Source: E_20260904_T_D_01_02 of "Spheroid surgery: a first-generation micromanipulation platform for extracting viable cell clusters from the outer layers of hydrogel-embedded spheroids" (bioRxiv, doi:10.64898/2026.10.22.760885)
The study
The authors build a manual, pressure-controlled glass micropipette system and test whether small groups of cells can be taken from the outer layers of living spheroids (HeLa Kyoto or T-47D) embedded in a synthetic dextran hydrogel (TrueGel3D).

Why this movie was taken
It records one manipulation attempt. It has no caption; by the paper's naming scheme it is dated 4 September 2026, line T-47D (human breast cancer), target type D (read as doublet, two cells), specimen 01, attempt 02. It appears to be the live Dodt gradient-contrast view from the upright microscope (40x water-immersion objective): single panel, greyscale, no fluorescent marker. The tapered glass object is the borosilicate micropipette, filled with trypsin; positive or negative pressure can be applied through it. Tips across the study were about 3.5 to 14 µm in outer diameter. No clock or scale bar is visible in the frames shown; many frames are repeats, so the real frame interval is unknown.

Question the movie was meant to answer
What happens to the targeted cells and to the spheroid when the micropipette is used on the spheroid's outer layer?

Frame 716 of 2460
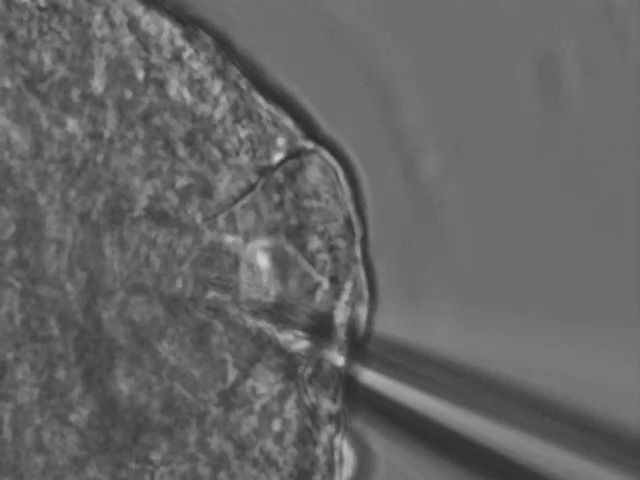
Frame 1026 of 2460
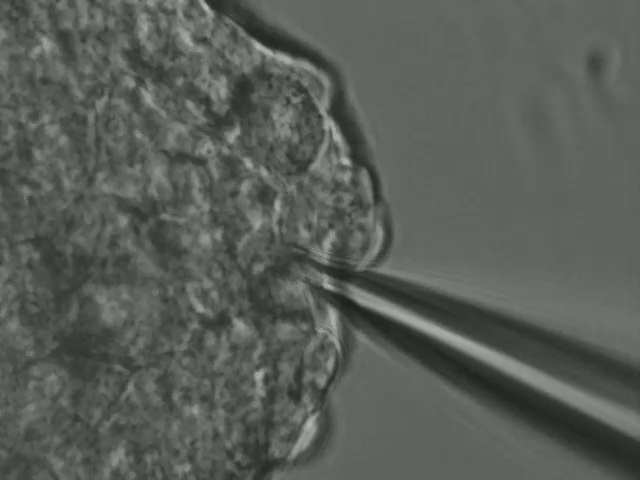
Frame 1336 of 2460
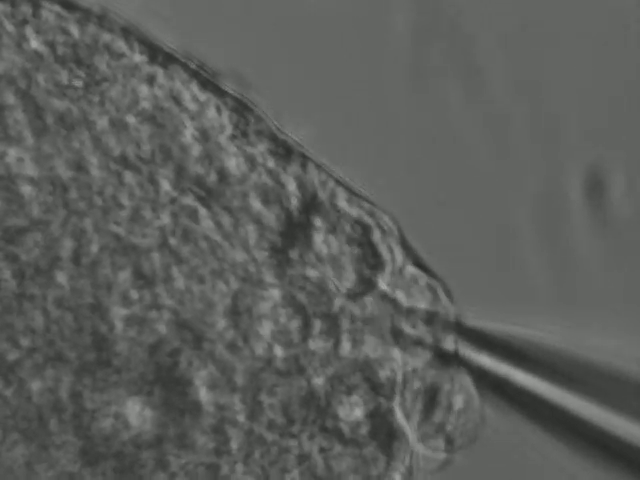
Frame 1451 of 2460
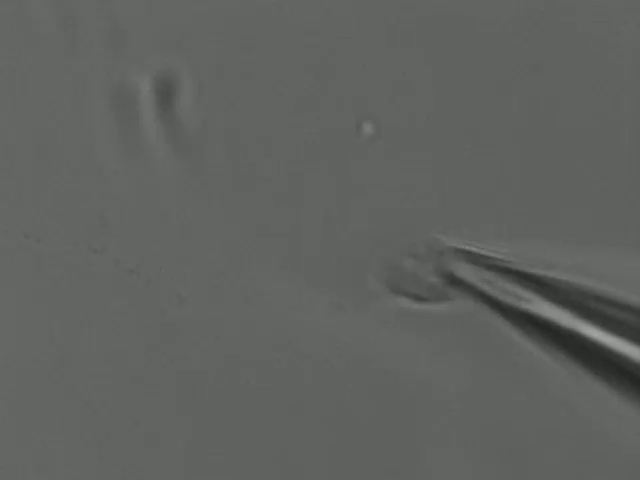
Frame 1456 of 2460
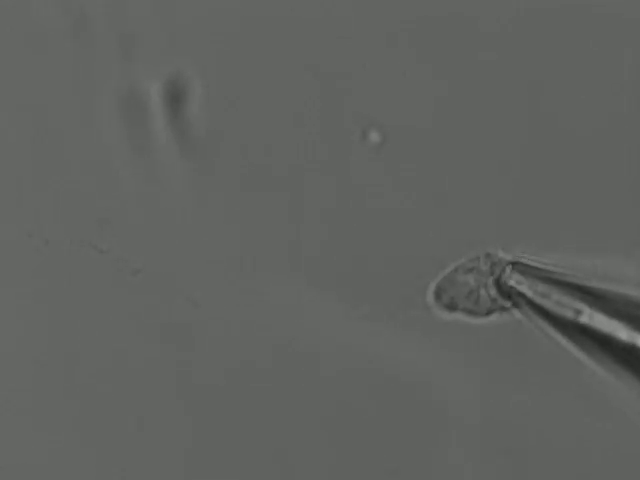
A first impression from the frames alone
A sharply outlined, rounded, granular body sits within the outer layer after the first pull. Seen: at frames 1012, 1026 and 1054 one round, coarsely granular body with its own dark outline stands out from the mottled tissue, and it is still recognisable at 1096. A dark patch, sometimes with a ring, stays in about the same place relative to the margin through about 1349 and may be the same object. It is not recognisable in the earlier sampled views, although those show somewhat different depths and areas. The notes do not mention it. Inference: it could be a surface cell that lost contacts and rounded up, a mitotic or dying cell, an engulfed cell, an intracellular lumen, or the loose body of frames 896-906 pressed back onto the spheroid. If the pull caused it, damage reached beyond the gripped cells.

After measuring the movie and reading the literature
A rounded cell visible inside the pulled spheroid
In one movie, a round, grainy body about the size of one cell really is visible just under the spheroid's surface after the first pull, but we cannot tell whether the pull made a cell round up or a cell simply moved into view, so it is not evidence of extra damage.

The tests that would decide this could not be run: there is no z-stack, no label, and the tissue cannot be tracked through blurred frames 971-976 or the pipette overlap at 776-806. One test I could add went partly against my first reading. When the spheroid's margin is left out, the body's interior matches back in time well in only one of three frames, and a smaller template failed in all three. What is traced back is the tissue site, not securely the body.

What is seen is one body in one movie. At frame 1011 it is a granular oval with a dark rim, roughly 18-19 by 22 µm, the size of a whole cell. It is there from 981 and can be followed beside a black patch to about 1356, though direct matching over that span is weak.

View and focus changed just before it appeared. Between 986 and 996 its outline weakens and returns as the margin changes appearance, and ordinary tissue changes too. Yet focus is not the whole account: rim contrast does not follow margin width over the run, and before the pull, at overlapping margin width, no round body is seen. The nearest granular cell there is elongated, aspect about 2.1-2.4 against 1.2-1.3 later, from hand-placed outlines. Margin width does not fix depth, and nothing proves these are the same cell. During the pull, at 906 and 921, a curved outline already encloses granular material at the tip, beside a dark cleft like the later patch.

No other T-47D movie opened (0 of 4) shows a cell-sized body appearing after a pull. One of four, from the same specimen, shows rounded internal bodies before its main pull, but the only one present before pipette contact is smaller. The other three were only sampled.

The best account remains an ordinary outer-layer cell that came into view and recoiled with the pulled tissue (about 50%). Rounding of a neighbour after lost adhesion is a serious rival (about 32%), and would extend what is known for flat HeLa cells (PMC10165398). Mitosis, death, a lumen or cell-in-cell cannot be separated. The loose floating body is a very unlikely source. Cause and mechanism are untested, and damage beyond the gripped cells is not shown.

The parts of the paper read, all four figures and Supplementary Note 1 do not mention the body, and no figure shows this experiment. A focus-matched stack before and after a pull, with membrane, nuclear and death labels, would settle it.

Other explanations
1. Pull- or trypsin-induced rounding of a neighbouring cell (about 32%). For: nearest earlier candidate has aspect 2.1-2.4, later body 1.2-1.3; rounding after lost adhesion is known. Against: identity unproven, depth not matched, ellipses hand-placed, and curved outlined material is already at the tip under tension at 906-921.
2. Mitotic or dying cell already there (about 9%). For: round, granular. Against: no plate, blebbing or dye evidence.
3. Lumen, vacuole or cell-in-cell (about 8%). For: smooth closed rim; the sister movie has a small dark-rimmed body and a ring with dark centre. Against: coarse granular content; no membrane marker.
4. Loose body of 896-911 pressed back on (about 1%). Against: it lies outside the spheroid at 906 and 921 while outlined granular material is inside, though that material's identity with the later body is inferred; the later body is under a continuous margin.
5. Noise or compression: rejected, since the body is tracked across many frames and stage moves.

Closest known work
PMC10165398 (opened, passages) is the nearest: HeLa cells round up after partial loss of substrate adhesion, through actomyosin and ERM proteins; trypsin, EDTA and Accutase are all effective. Same: de-adhesion gives rounding. Differs: flat cells on a substrate, with markers; the authors leave spheroids as future work. Left as new, only if identity were shown: rounding of an unextracted cell within a pulled spheroid. Not opened, abstracts only: PMC5505699 (mitotic rounding and entosis), PMC10095369 (cell-in-cell figures in breast cancer), PMC8134717 (T-47D spheroid light-sheet data). Searches on micropipette pulling of aggregates returned nothing describing this event.

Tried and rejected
1011 template against all earlier frames: maximum 0.46, top positions on the margin edge, so uninformative about absence. Rim contrast against band width over the whole run: no relation. Templates from 946 and 926 to 981-1011: ambiguous or wrong sites. The claim that the body itself is traced back by matching at 956-966: narrowed, because the match is carried mainly by the margin. Loose-body origin: judged very unlikely. Tests needed that could not be run: z-stack at fixed position before and after the pull, membrane, nuclear and death labels, tracking through the blurred frames 971-976 and through pipette overlap at 776-806.

